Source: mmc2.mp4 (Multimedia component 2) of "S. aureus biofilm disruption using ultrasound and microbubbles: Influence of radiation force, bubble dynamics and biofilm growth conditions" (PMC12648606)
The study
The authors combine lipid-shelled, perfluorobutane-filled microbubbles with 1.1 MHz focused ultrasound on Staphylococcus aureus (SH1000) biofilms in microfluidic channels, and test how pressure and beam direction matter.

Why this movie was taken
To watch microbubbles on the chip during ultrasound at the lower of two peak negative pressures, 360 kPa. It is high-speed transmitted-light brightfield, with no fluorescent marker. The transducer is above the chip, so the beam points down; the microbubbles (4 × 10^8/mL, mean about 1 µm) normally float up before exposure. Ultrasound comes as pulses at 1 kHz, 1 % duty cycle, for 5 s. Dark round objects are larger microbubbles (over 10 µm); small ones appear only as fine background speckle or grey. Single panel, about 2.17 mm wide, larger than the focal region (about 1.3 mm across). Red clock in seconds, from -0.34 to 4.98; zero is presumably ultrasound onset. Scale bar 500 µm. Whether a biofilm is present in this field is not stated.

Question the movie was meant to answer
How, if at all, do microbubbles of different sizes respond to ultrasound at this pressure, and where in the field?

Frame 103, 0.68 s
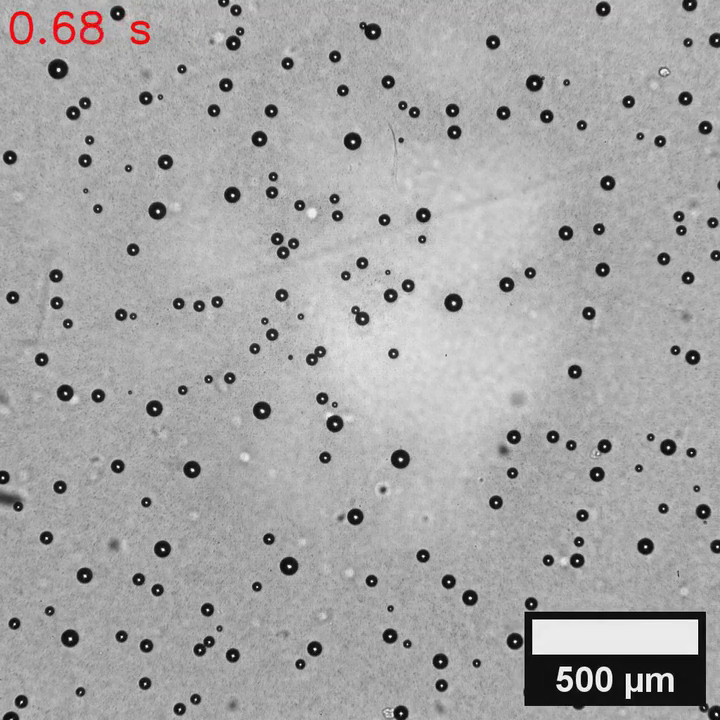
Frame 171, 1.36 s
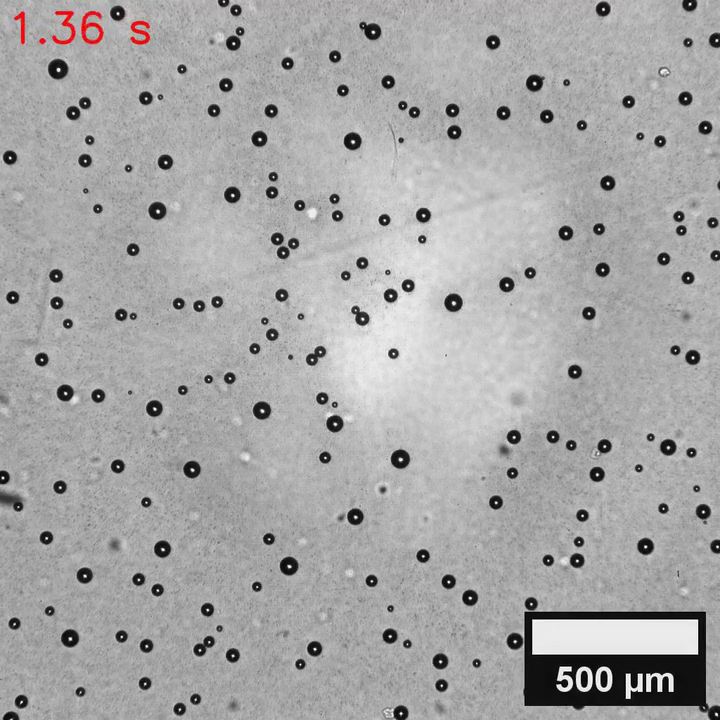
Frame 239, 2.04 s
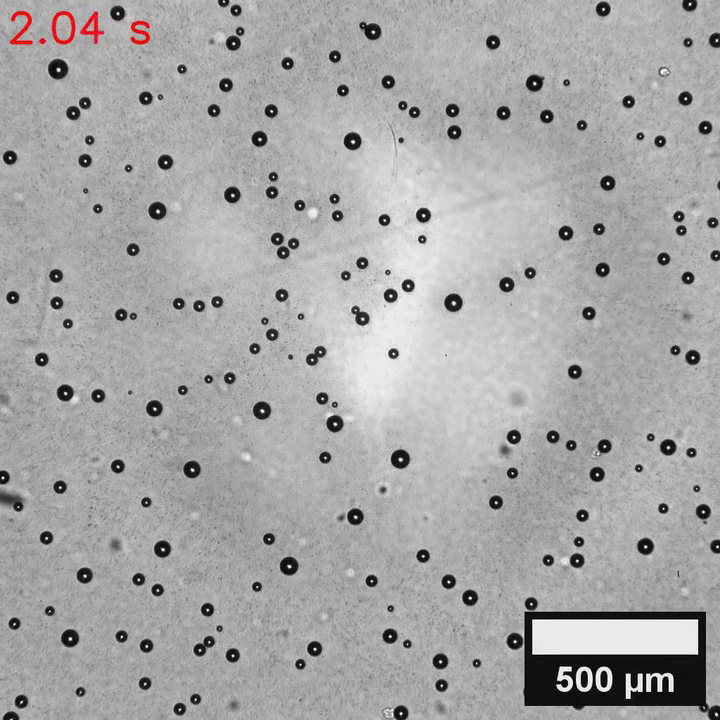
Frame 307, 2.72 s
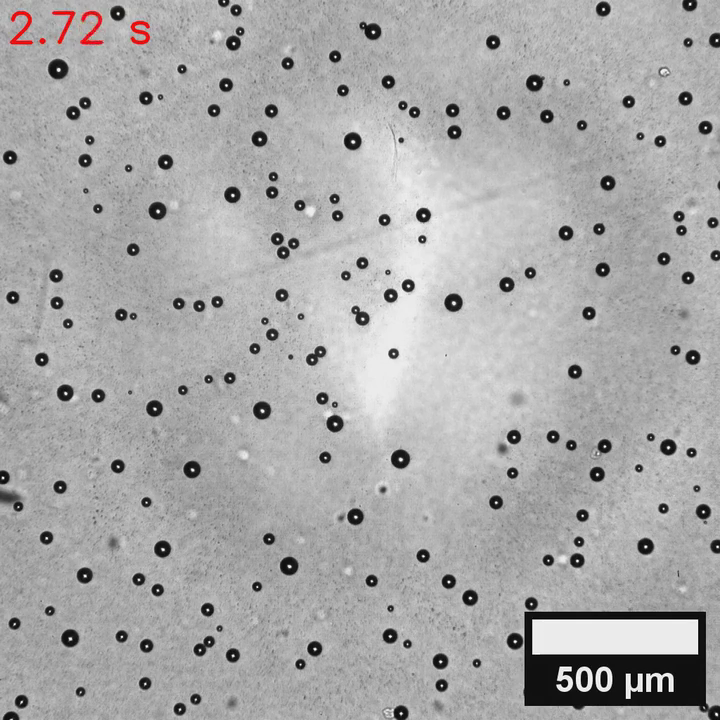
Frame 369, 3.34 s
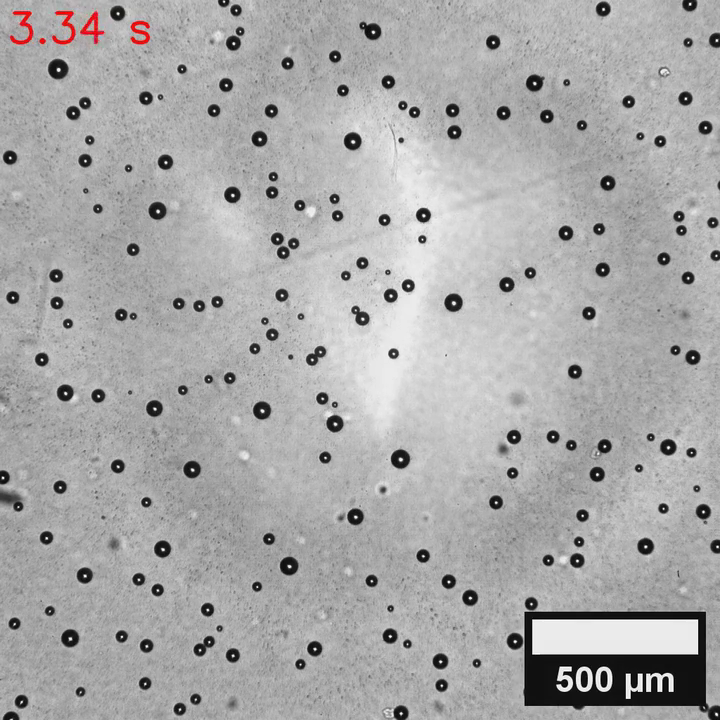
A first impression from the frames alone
Clear lanes narrow and migrate the same way, as if a converging flow were squeezing bubble-poor liquid into sheets. Seen: a diffuse bright core becomes a band and then a thin curved line, narrowing by eye about two- to threefold between roughly 1.4 and 5 s. The separate streak sharpens too. Both shift away from the side with the crowded large bubbles, and neither has settled by 4.86 s. Inference: steady narrowing plus a shared drift is what a strain flow does to a cleared parcel of liquid, so the lanes may mark boundaries between streaming cells and not pressure nodes. A fixed standing wave should hold its lanes in place. Slow change in the field, for example from heating or from bubbles altering attenuation, could also move them. If real, delivery to a biofilm within one focus would be strongly uneven.

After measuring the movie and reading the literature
Ultrasound-cleared liquid narrows into a drifting bright lane
In one recording of weak focused ultrasound, part of the patch cleared of tiny bubbles narrows over a few seconds to a bright strip about 100 micrometres wide that drifts sideways, while fine bubbles farther out move towards the focus; whether liquid flow causes it is untested.

The test that would settle the cause, neutral beads at several depths with and without bubbles, does not exist here, and the reader's exponential-strain test failed: a pure exponential fits best at 0 of 5 sites. What follows is one recording.

When ultrasound starts, the tiny bubbles that make the background grey vanish from an irregular core within one or two frames, except in halos around large bubbles. From about 1 s a brighter band appears inside this core beside the crowded large bubbles. By 5 s it is a curved line about 100 um wide, and a second streak has sharpened to its upper left. 

The narrowing is real: 1.6- to 2.0-fold at 4 of 5 measured sites (three rows of the one band, and the streak) between 1.5 and 4.85 s; the fifth is inconsistent between methods. It is mostly one-sided. The left edge advances at 12-42 um/s while the right edge barely moves, and the streak drifts the same way at about 33 um/s. The line still shifts at the end, although its width has levelled off at row 275.

Is there converging motion? Before ultrasound the fine texture has no consistent direction; afterwards it has, here and in mmc3. Beyond 650 um from the centre 86-100 % of windows point inwards, while in the first second 20 of 23 core windows point outwards, meeting near the dark rim. In the last two seconds texture points towards the lane from both sides, on 4-7 windows per distance bin. 

Evidence against this as the cause is substantial. In the middle period, when the band is already narrowing, the three windows just left of it point away from it. Early on the meeting line is at the rim, not at the lane. Late shuffled controls were not null (0.47), and tracked dots between 550 and 900 um are as often outward as inward. Converging transport is therefore a leading but modest account of the late stage; bubble migration and a slowly changing field remain open. A fixed standing wave is unlikely because the lanes travel.

The paper prints the band in Fig. 4a(i) without comment and describes outward clearing by dissolution and push out of focus. Its supplementary beam and before/after images were read only as captions. The nearest paper opened, PMC7025580, has bubble gathering, brightening and flow under similar pulses. What is left as new is the narrowing, drifting lane, seen in 0 of 5 other movies, none of which could show it well.

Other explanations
1. Direct bubble migration (lateral radiation force, or attraction among bubbles) rather than streaming, about 27 %. For: small bubbles stay in dark halos round large ones at onset; dots cluster at the rim; the only tracers are bubbles. Against: direction is coherent over hundreds of micrometres. Not separable here.
2. Slow change in the sound field (heating, attenuation, shielding by the large-bubble group), about 12 % as the main cause. For: the one-sided advance from the crowded side, and middle-period texture that does not converge. Against: it does not by itself predict opposed texture motion. Untested.
3. Fixed standing-wave sorting, about 4 %. For: width levels off at row 275 and exponential-plus-plateau fits best at two sites. Against: left edges move up to 42 um/s, the streak centre about 33 um/s, and no periodic lattice is seen (half wavelength in water about 0.67 mm).
4. Drift, refocus, splice or saturation artefact, about 2 %. Against: flat pre-ultrasound control, no duplicate frames, large bubbles fixed by eye.
Reader's steady strain law: not established. Exponential plus plateau preferred at row 275 (AIC 246 v 293) and row 320 (236 v 252), tied at row 350 (277 v 277), straight line preferred for the streak (333 v 346) and row 395 (436 v 444): a pure exponential wins at 0 of 5 sites. Rates of 0.17-0.26 /s are descriptive only.

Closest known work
PMC7025580 (opened, selected passages) is nearest: SonoVue in 1 MHz pulses at 0.20/0.35/0.70 MPa with tracer micro-PIV. Same: bubbles gather, image brightness rises, flow is unsteady and then patterned. Differs: true tracers, cluster-scale flow; no cleared parcel narrowing to a moving lane in the passages read. What is left as new is only the narrowing, drifting lane and the two-sided motion at focus scale, from one recording.
PMC12648606 (source, opened): same movie; outward clearing and rim clustering, no lane or inward transport described.
PMC13264341 (opened, selected passages): 1.125 MHz short pulses in a microchannel; clustering bubbles against 'frozen' wall-held ones. May explain the still large bubbles; no narrowing lane in the passages read.
PMC6187510 (not opened, search abstract): Bjerknes forces on coated microbubbles; relevant to rival 1.

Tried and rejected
First PIV locked on the static correlation peak at one constant speed; replaced by antisymmetric correlation, whose displacement hardly grows with lag, so only directions are used. A check returned nothing; rerun as a check. Shuffled controls agreed 0.03 / 0.33 / 0.47 (early / middle / late), so part of the late agreement is static bias. Dot tracking: 170 late tracks, median moving speed 15 um/s, mixed directions in dense clusters; only 5 early tracks; almost none near the lane, and the few middle-period dots within 550 um (n=6) move outward. Fixed-axis Gaussian widths dropped as confounded, though two of the band's row ranges there show no narrowing. Strain rate not claimed: pure exponential best at 0 of 5 sites. mmc4 texture moves mainly in one direction, uninformative on convergence.

